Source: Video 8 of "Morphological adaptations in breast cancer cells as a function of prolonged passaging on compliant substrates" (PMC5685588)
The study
The authors grow two human breast cancer cell lines, MDA-MB-231 and MCF-7, on collagen I-coated polyacrylamide gels of different stiffness or on standard tissue culture plastic. They ask whether prolonged culture on a gel affects how cells behave on it, including attachment, proliferation, shape and spreading.

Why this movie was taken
It is one of three MCF-7 live-imaging conditions. Here cells were kept on a soft 1 kPa gel for three passages (9 days in total), harvested, and seeded onto a new 1 kPa gel. The companion movies show cells taken from plastic and seeded on a 1 kPa gel or on the rigid control. Single panel, transmitted light (methods say brightfield), 20X objective, no fluorescent marker. Imaging began just after seeding; the methods give one image every 15 s for 5 h, but this file has only 74 frames, so its frame interval and exact span are uncertain. No clock or scale bar is visible in the first and last frames. The condition is identified from caption and file number, not from a label in the image.

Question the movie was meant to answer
What happens to the shape and area of gel-conditioned MCF-7 cells during the first hours after seeding on a fresh soft gel?

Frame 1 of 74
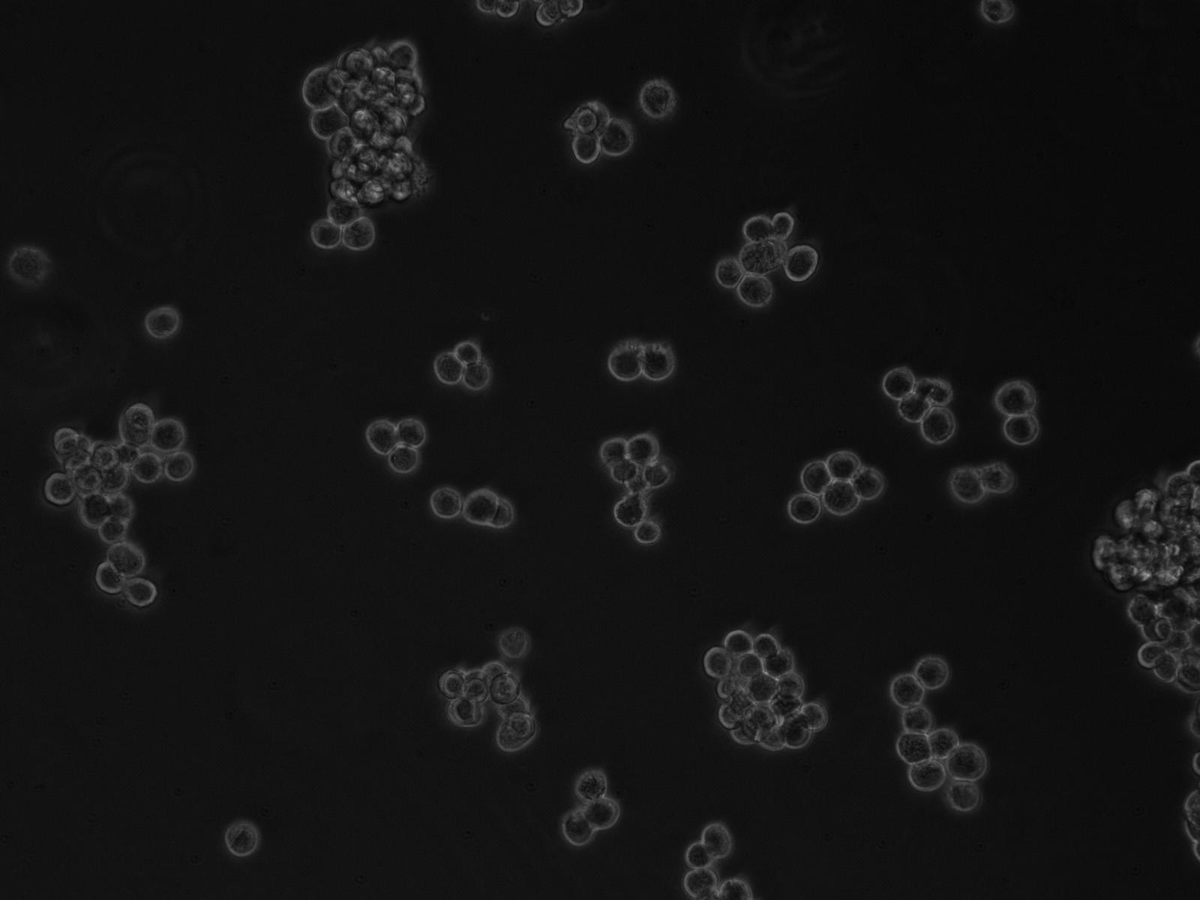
MCF-7 cells are luminal-type breast cancer cells that keep E-cadherin, so they hold to one another as well as to matrix. After harvest, a cell is rounded by cortical actomyosin tension. To spread, its integrins (mainly α2β1 on collagen I) must bind the coating, link through talin to actin, and support protrusions that pull against the substrate. A 1 kPa gel yields under that pull, so in many cell types adhesions mature poorly and spreading is limited, while cadherin contacts compete to keep cells together. The experiment asks whether nine days on soft gel have changed how these cells manage that balance on a fresh one.

At present they have barely engaged the gel: nearly every cell is a sphere with a smooth, sharply refracting edge, and no broad lamella is visible. A few margins look uneven, as in the touching pair with small bumps along one side, which are probably blebs or early protrusions. Few cells are alone. Most sit in pairs, chains and small groups, and two large aggregates are piled several cells deep. Such aggregates probably survived harvest or formed in suspension, though one frame cannot separate cadherin-bonded cells from neighbours that merely settled together. The flattened contacts within some groups favour real adhesion.

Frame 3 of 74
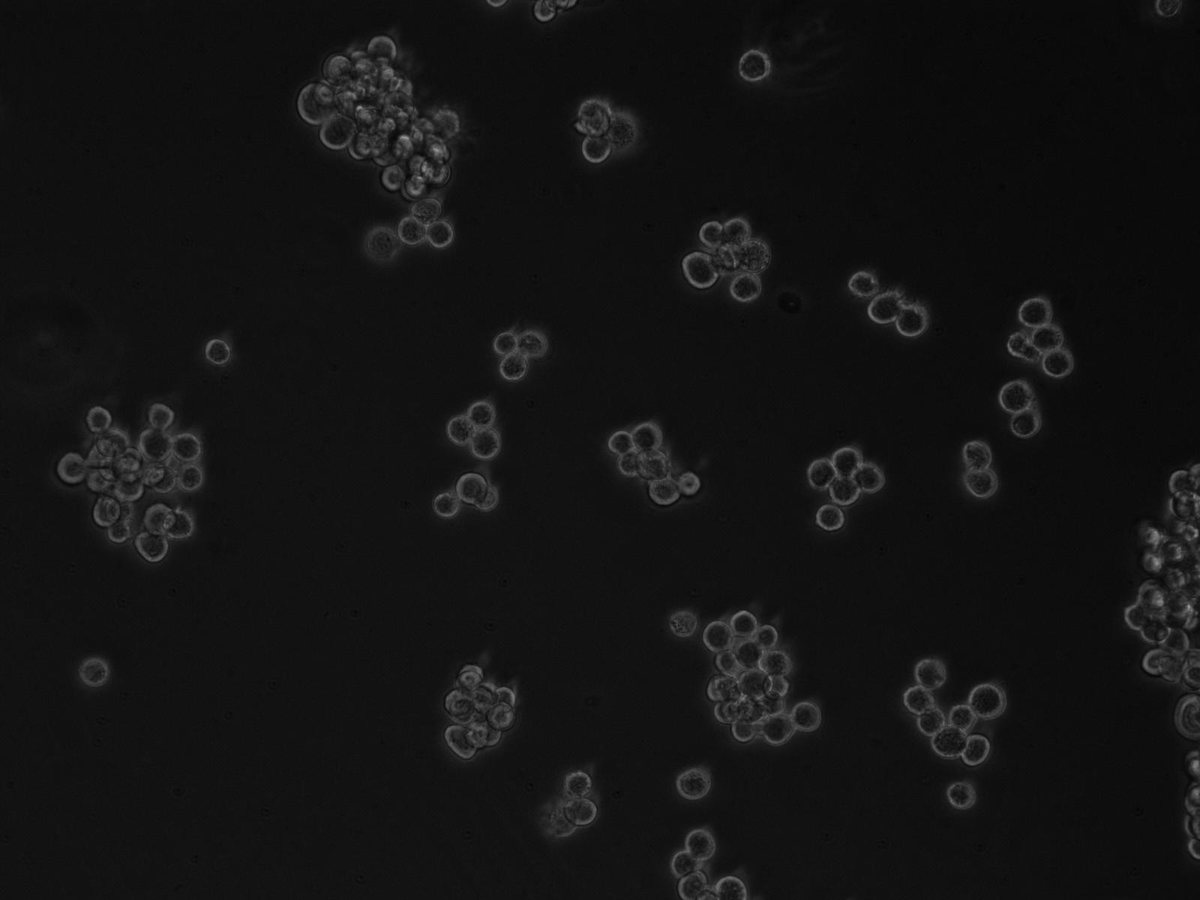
Most cells are still not anchored to the gel: they roll, swing and drift over it, and this movement is probably passive. One blurred single cell, evidently lying above the focal plane, travels many cell diameters to reach the trio below the upper aggregate. That is far too fast for crawling if the movie spans roughly 5 h, so medium flow is the likelier cause. Because neighbouring groups move in different directions, and some hardly move, stage shift alone cannot explain it.

Cell-cell bonds are outperforming matrix bonds. Trios rotate and shift without falling apart, which strengthens the earlier case for real adhesion, probably through E-cadherin. The large left-hand cluster has folded its trailing chain into a rounder mass. Cadherin-linked actomyosin tension could draw it in, but a loose chain could also fold passively. Some links are weak: the lower-right chain swings away from its end cell, which stays in place and may be tethered to collagen. No cell has visibly spread.

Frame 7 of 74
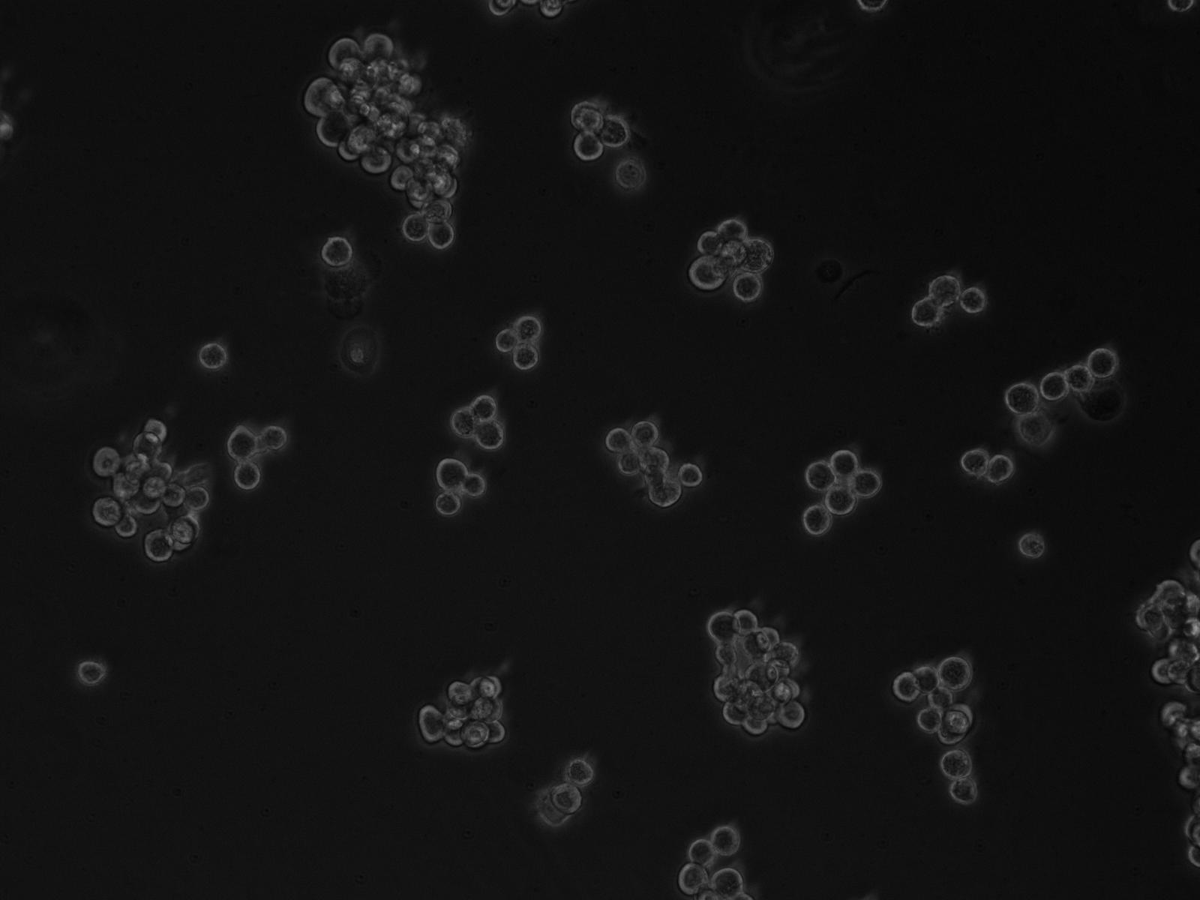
Freely moving cells are meeting and sticking, so groups are forming faster than cells are spreading. Near the right edge, a drifting pair joins a larger group end to end, and the chain swings as one piece, with a dark, low-contrast body hanging from it. Such quick capture would suit E-cadherin, later reinforced by actin. Contact does not always hold: the blurred cell that reached the trio below the upper aggregate has moved on.

A sharp round cell has drifted in beneath the upper aggregate, tethered to a clump of swollen, grainy, low-contrast bodies that swing with it. Because they arrive in the flow, those bodies are not spread cells; they may be dead or damaged cells.

The lower-right arc folds into a compact cluster, and the lower-centre aggregate draws in its outlying cell, through shared tension or passive rolling. The left-hand aggregate appears to shed a trio.

A few cells seem to hold the gel. The lone cell below the left-hand aggregate stays put and looks slightly angular. The lower cell of the pair left at the end of the right-hand chain is losing its bright rim, perhaps the start of flattening.

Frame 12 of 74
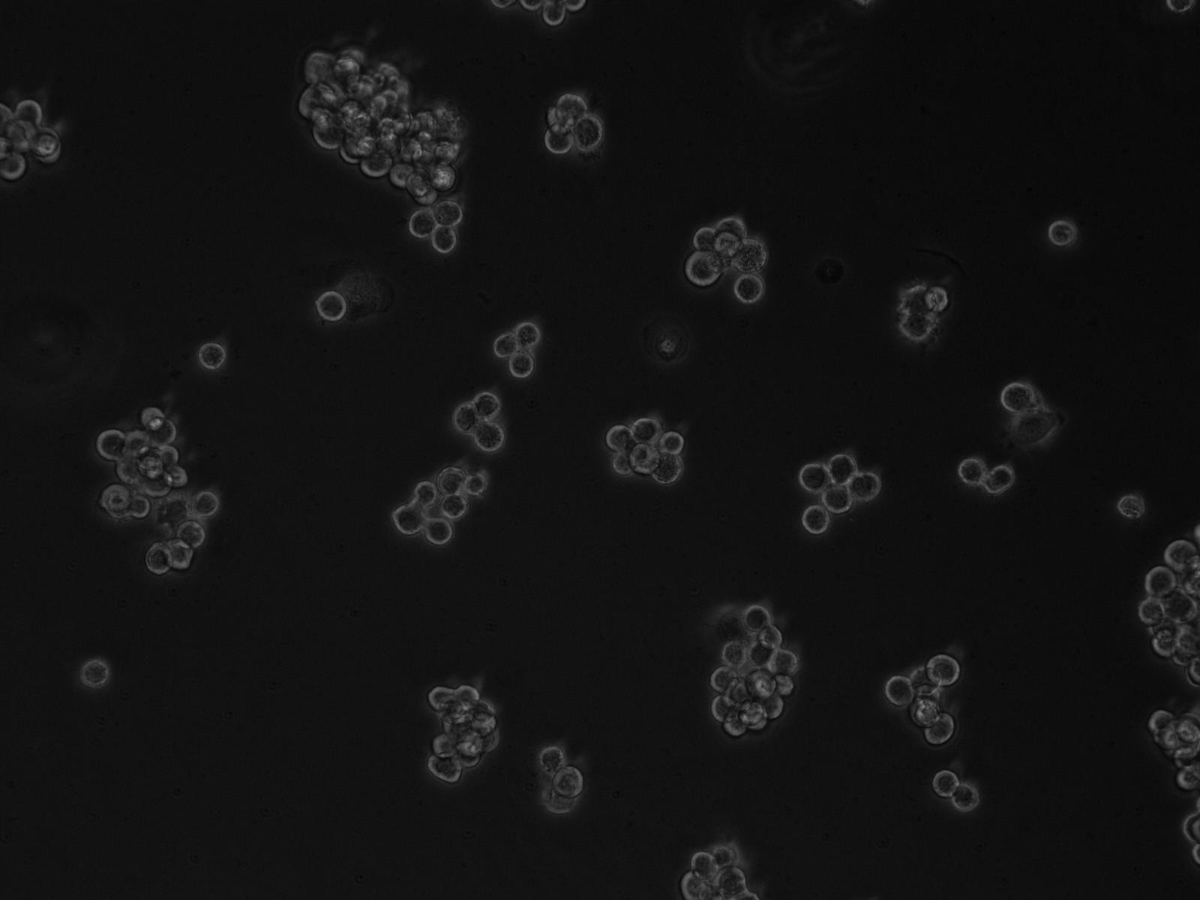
One cell has now spread on the gel, against the general trend. The lower cell of the right-hand pair lost its bright rim and flattened into an angular shape with thin, dark, pointed margins about five frames ago, and it still holds that shape beside a round partner. Integrins have probably gripped collagen well enough to support an actin-driven lamella; a tilted sphere would not show those edges.

Elsewhere groups are being sorted by bond strength. The trio beside the left-hand aggregate drifted into the neighbouring central trio and was held, making one cluster of about six cells. The string of seven or so further right folded into a compact rosette, as shared cadherin-linked tension would produce, though tumbling could also do it.

Capture is reversible. The right-hand chain broke at its new junction, and three round cells floated away with the dark body; that contact was probably too young for actin to reinforce. The pair left behind contains the spread cell.

The blurred drifter slowed and now has a sharp rim, so it has probably settled. The angular lone cell has rounded again, so that shape was not stable spreading.

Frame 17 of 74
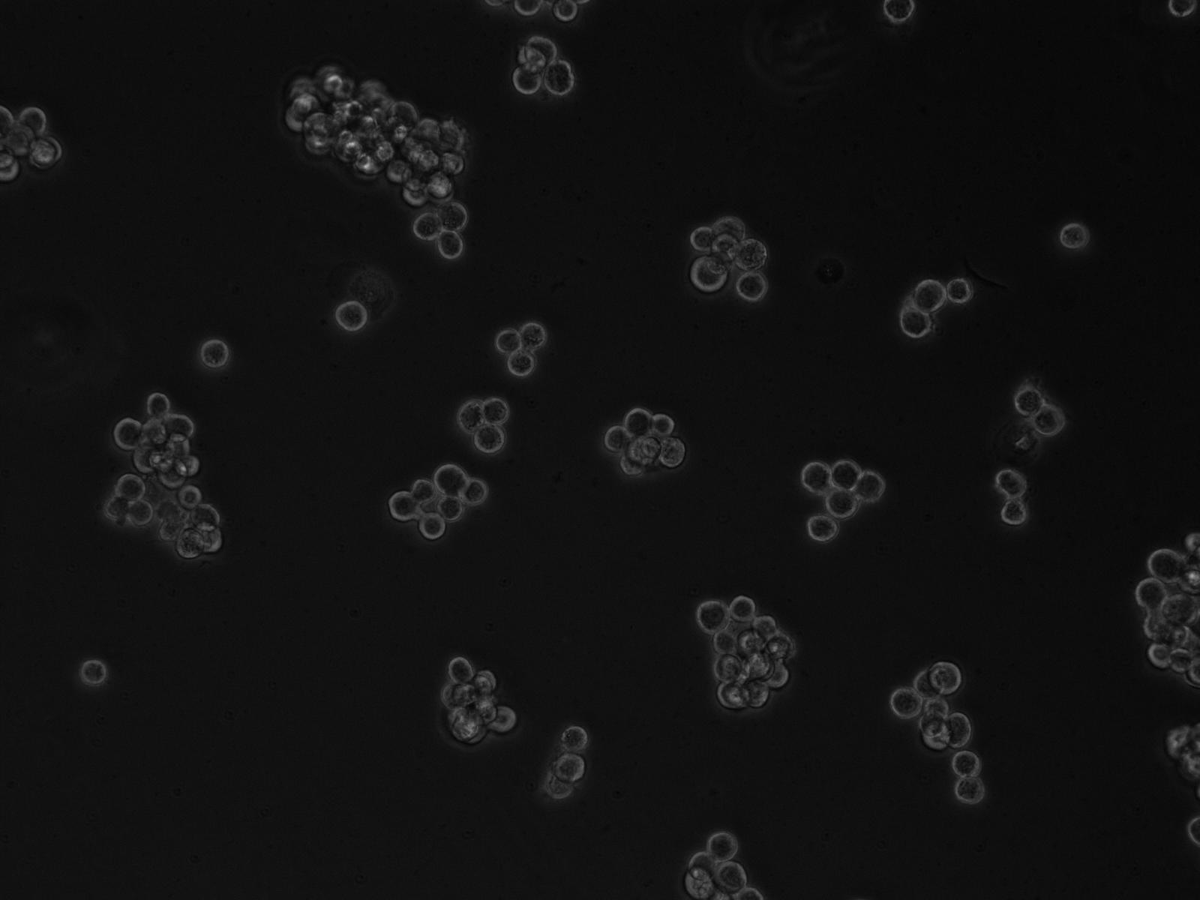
The spread cell has let go: the flattened member of the right-hand pair shortens, loses its pointed margins and is a bright sphere again by frame 16, after about eight frames of spreading. The pair's outline shrinks by roughly a quarter. Cortical actomyosin has probably pulled in a lamella whose adhesions were too weak to hold on this soft gel. It stays joined to its partner throughout, so the cell-cell bond outlasted the grip on collagen.

Other groups keep rearranging. The upper-right clump opens into a trio in one plane, and a blurred cell sharpens at the margin of the lower-centre aggregate; settling under gravity, with cadherin contacts acting as hinges, would explain both.

Medium is still flowing: a small floating particle crosses several groups within two frames, while the small central clusters hardly move. They may be held by early collagen bonds, or lie in slower fluid next to the gel. The topmost cluster has shifted by about two cell diameters.

New contacts stay tentative. At lower right a pair touches its neighbouring cluster, separates, then swings back against it.

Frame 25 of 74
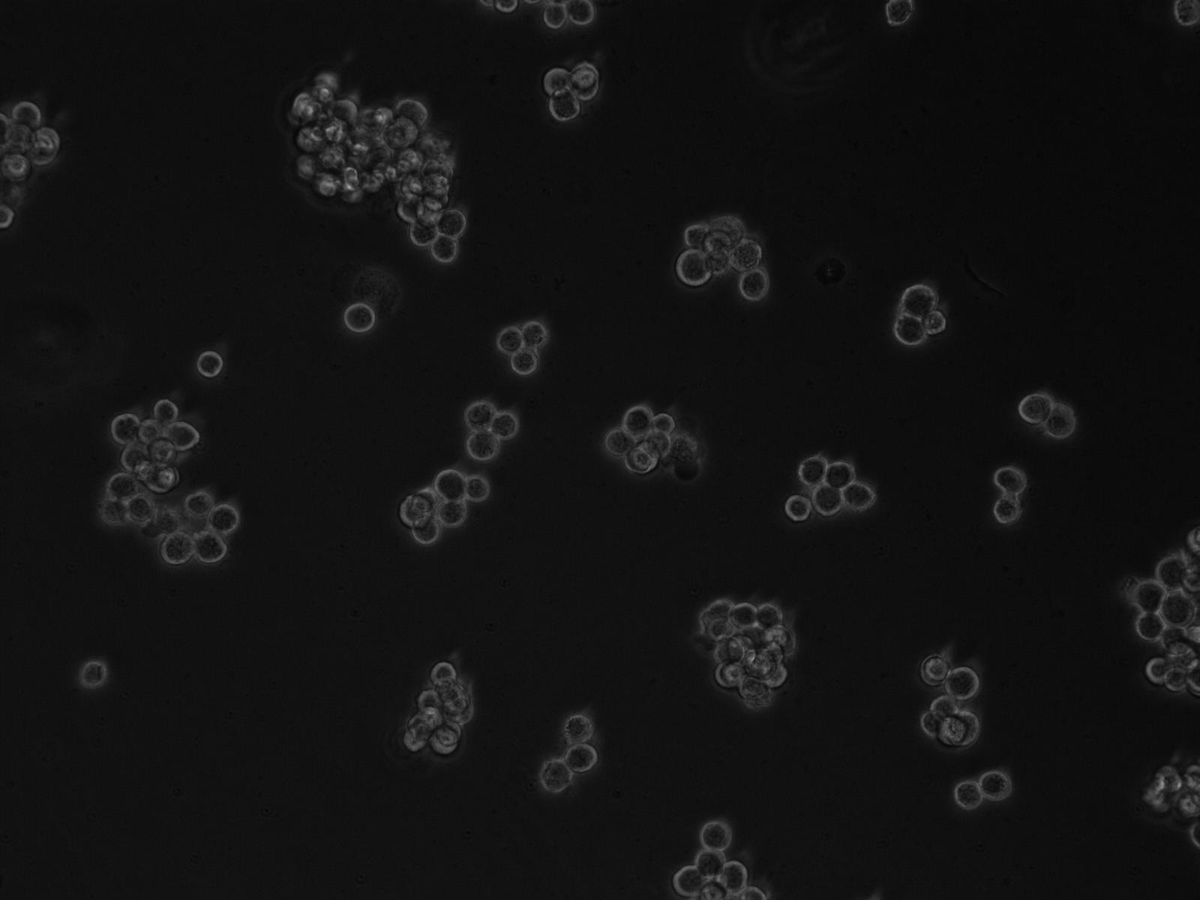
Cells are starting to die on the gel. The lone cell at upper right, sharp and seemingly seated, swells to about 1.4 times its diameter and turns from a bright-rimmed sphere into a dark, grainy disc over about two frames, then drifts away. An end cell of the central group now does the same and pushes out a smooth, clear balloon. Swelling, loss of refractility and giant vesicles mark necrotic loss of membrane integrity in other tumour cells (PMC3083409), so these cells have probably lysed. Without a viability dye this is inferred; harvest damage, poor anchorage or imaging stress could be the cause. The disappearance at upper right is therefore no test of how well a living cell held collagen.

Living groups keep rearranging while joined. The open trio at upper right folds until its small end cell touches both partners, the lower-centre trio unfolds into one plane, and the lower part of the left-hand aggregate opens into a flatter ring. The lower-right pair has parted from its cluster again.

At the base of the left-hand aggregate one cell puts out a thin, dark protrusion, but no cell stays spread.

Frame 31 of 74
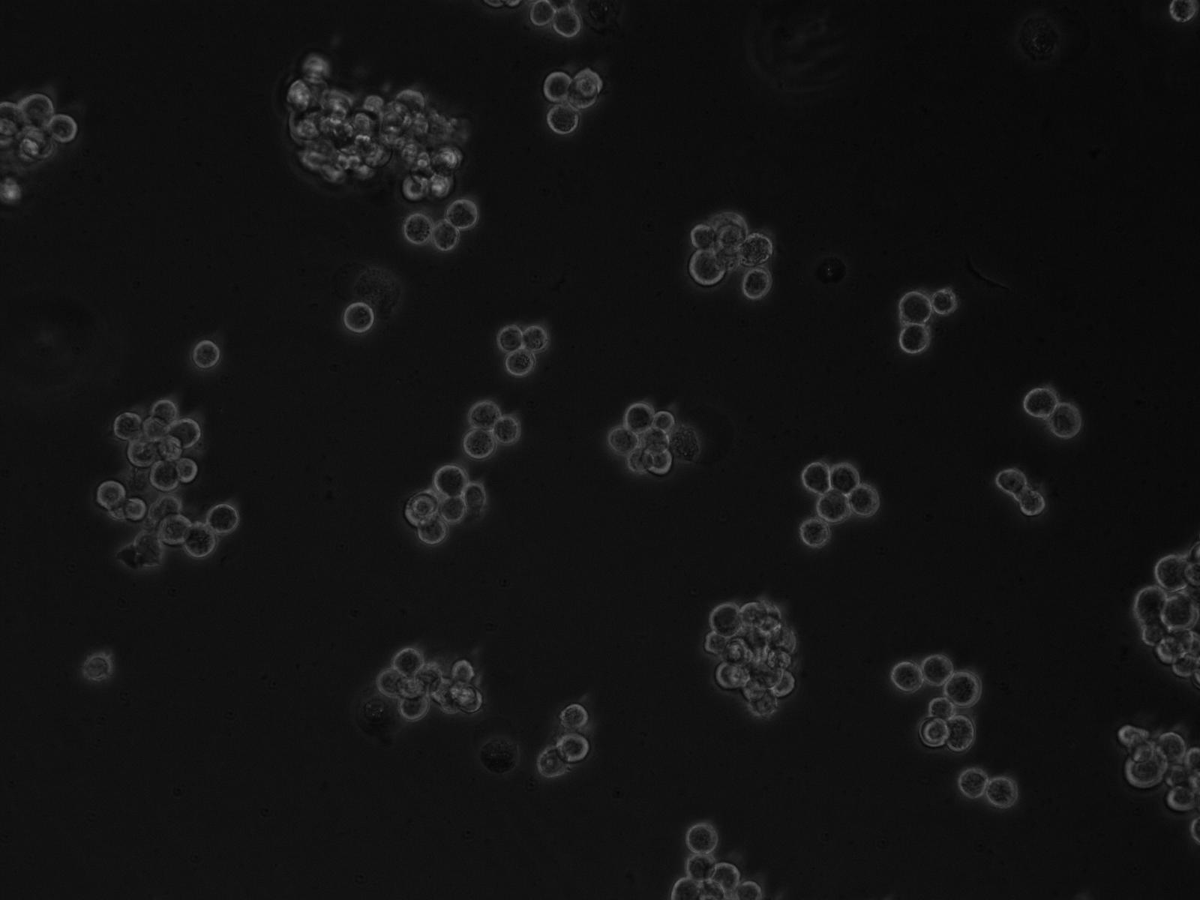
Cells are dying and testing the gel at the same time. The central group's lysed end cell stays in place as a grainy ghost while its clear balloon enlarges and fades, and a lone cell at the top edge turns into a similar ghost in a single frame, then drifts off. Two more dark, swollen bodies arrive beside the lower-centre-left cluster; one stays, the other rolls away.

At the base of the left-hand aggregate a living cell spreads. It flattens into a low triangle with thin, dark edges at frame 29, draws in, and has a dark lamella-like tongue again now. This looks like actin protrusion gripping collagen and being pulled back by contraction.

Groups are also loosening. The lower-centre-left cluster swings sideways and opens into a rosette beside a smaller clump. Three cells at the tail of the upper aggregate part from it yet stay bonded to one another, so adhesion fails at particular junctions, probably under flow and settling. The folded right-hand trio opens again, and at lower right a stacked cell drops into plane, leaving a bent chain. The lone lower-left cell turns ragged, possibly blebbing.

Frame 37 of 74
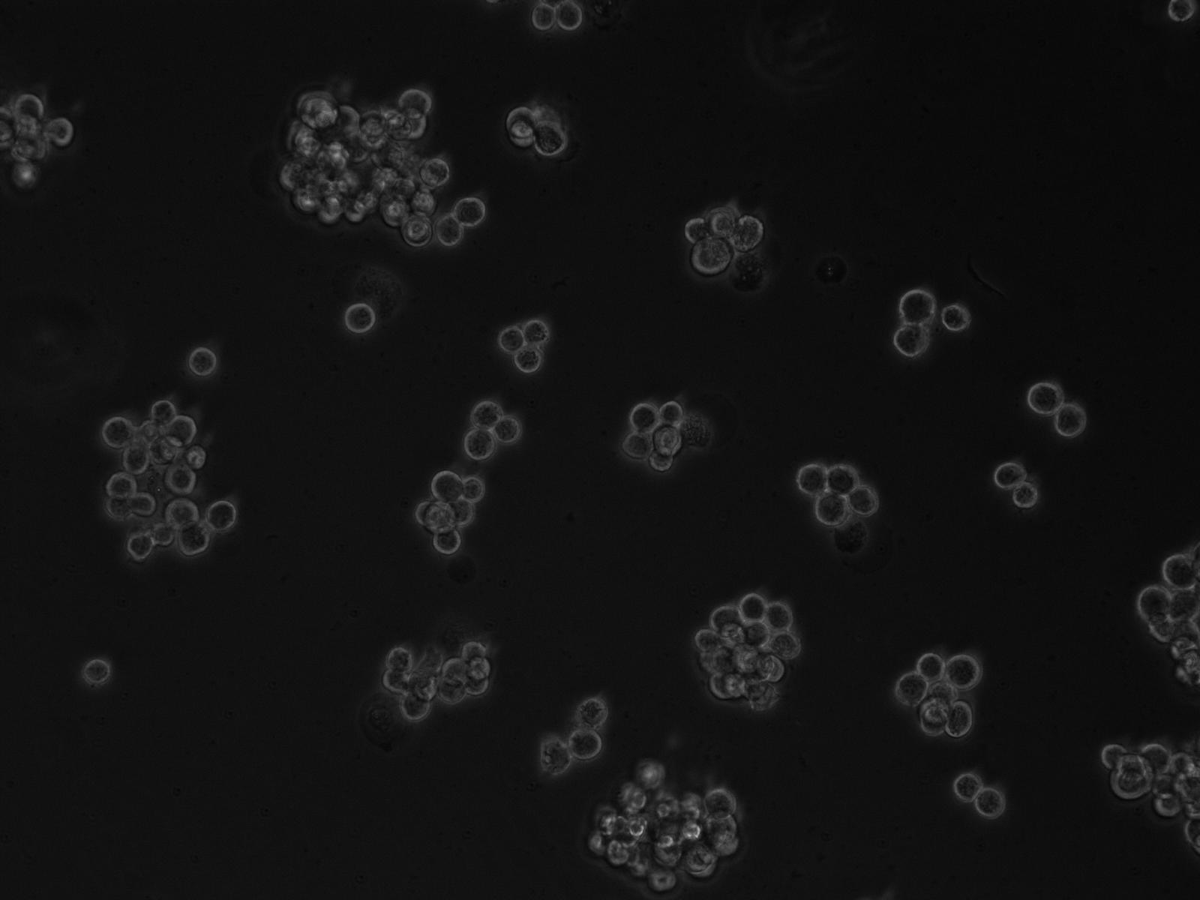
Two more cells have lysed. At right-centre, the round cell at the lower end of its group becomes a dark granular body within a frame or two and blows out a wide, faint balloon. In the upper-right group an end cell turns into a grainy disc at frame 36. Both ghosts stay beside their partners, so remaining contacts or debris still tether them; their granules stay sharp, which argues against a mere tilt out of plane.

Living cells are held mainly by one another, and even large masses have not anchored to collagen. A multicellular aggregate, previously showing only its margin at the bottom edge, comes almost wholly into view in a single frame step, so it was probably rolled or carried by flow. The trio that parted from the upper aggregate is met by a swinging lobe; one cell now lies at the aggregate's rim beside the other two, so that separation was reversible. The right-hand trio's small cell has separated from its pair.

The ragged lower-left cell is round again, and the narrowed right-hand pair has rounded up. The cell that spread at the base of the left-hand aggregate has drawn in again, so spreading remains transient.

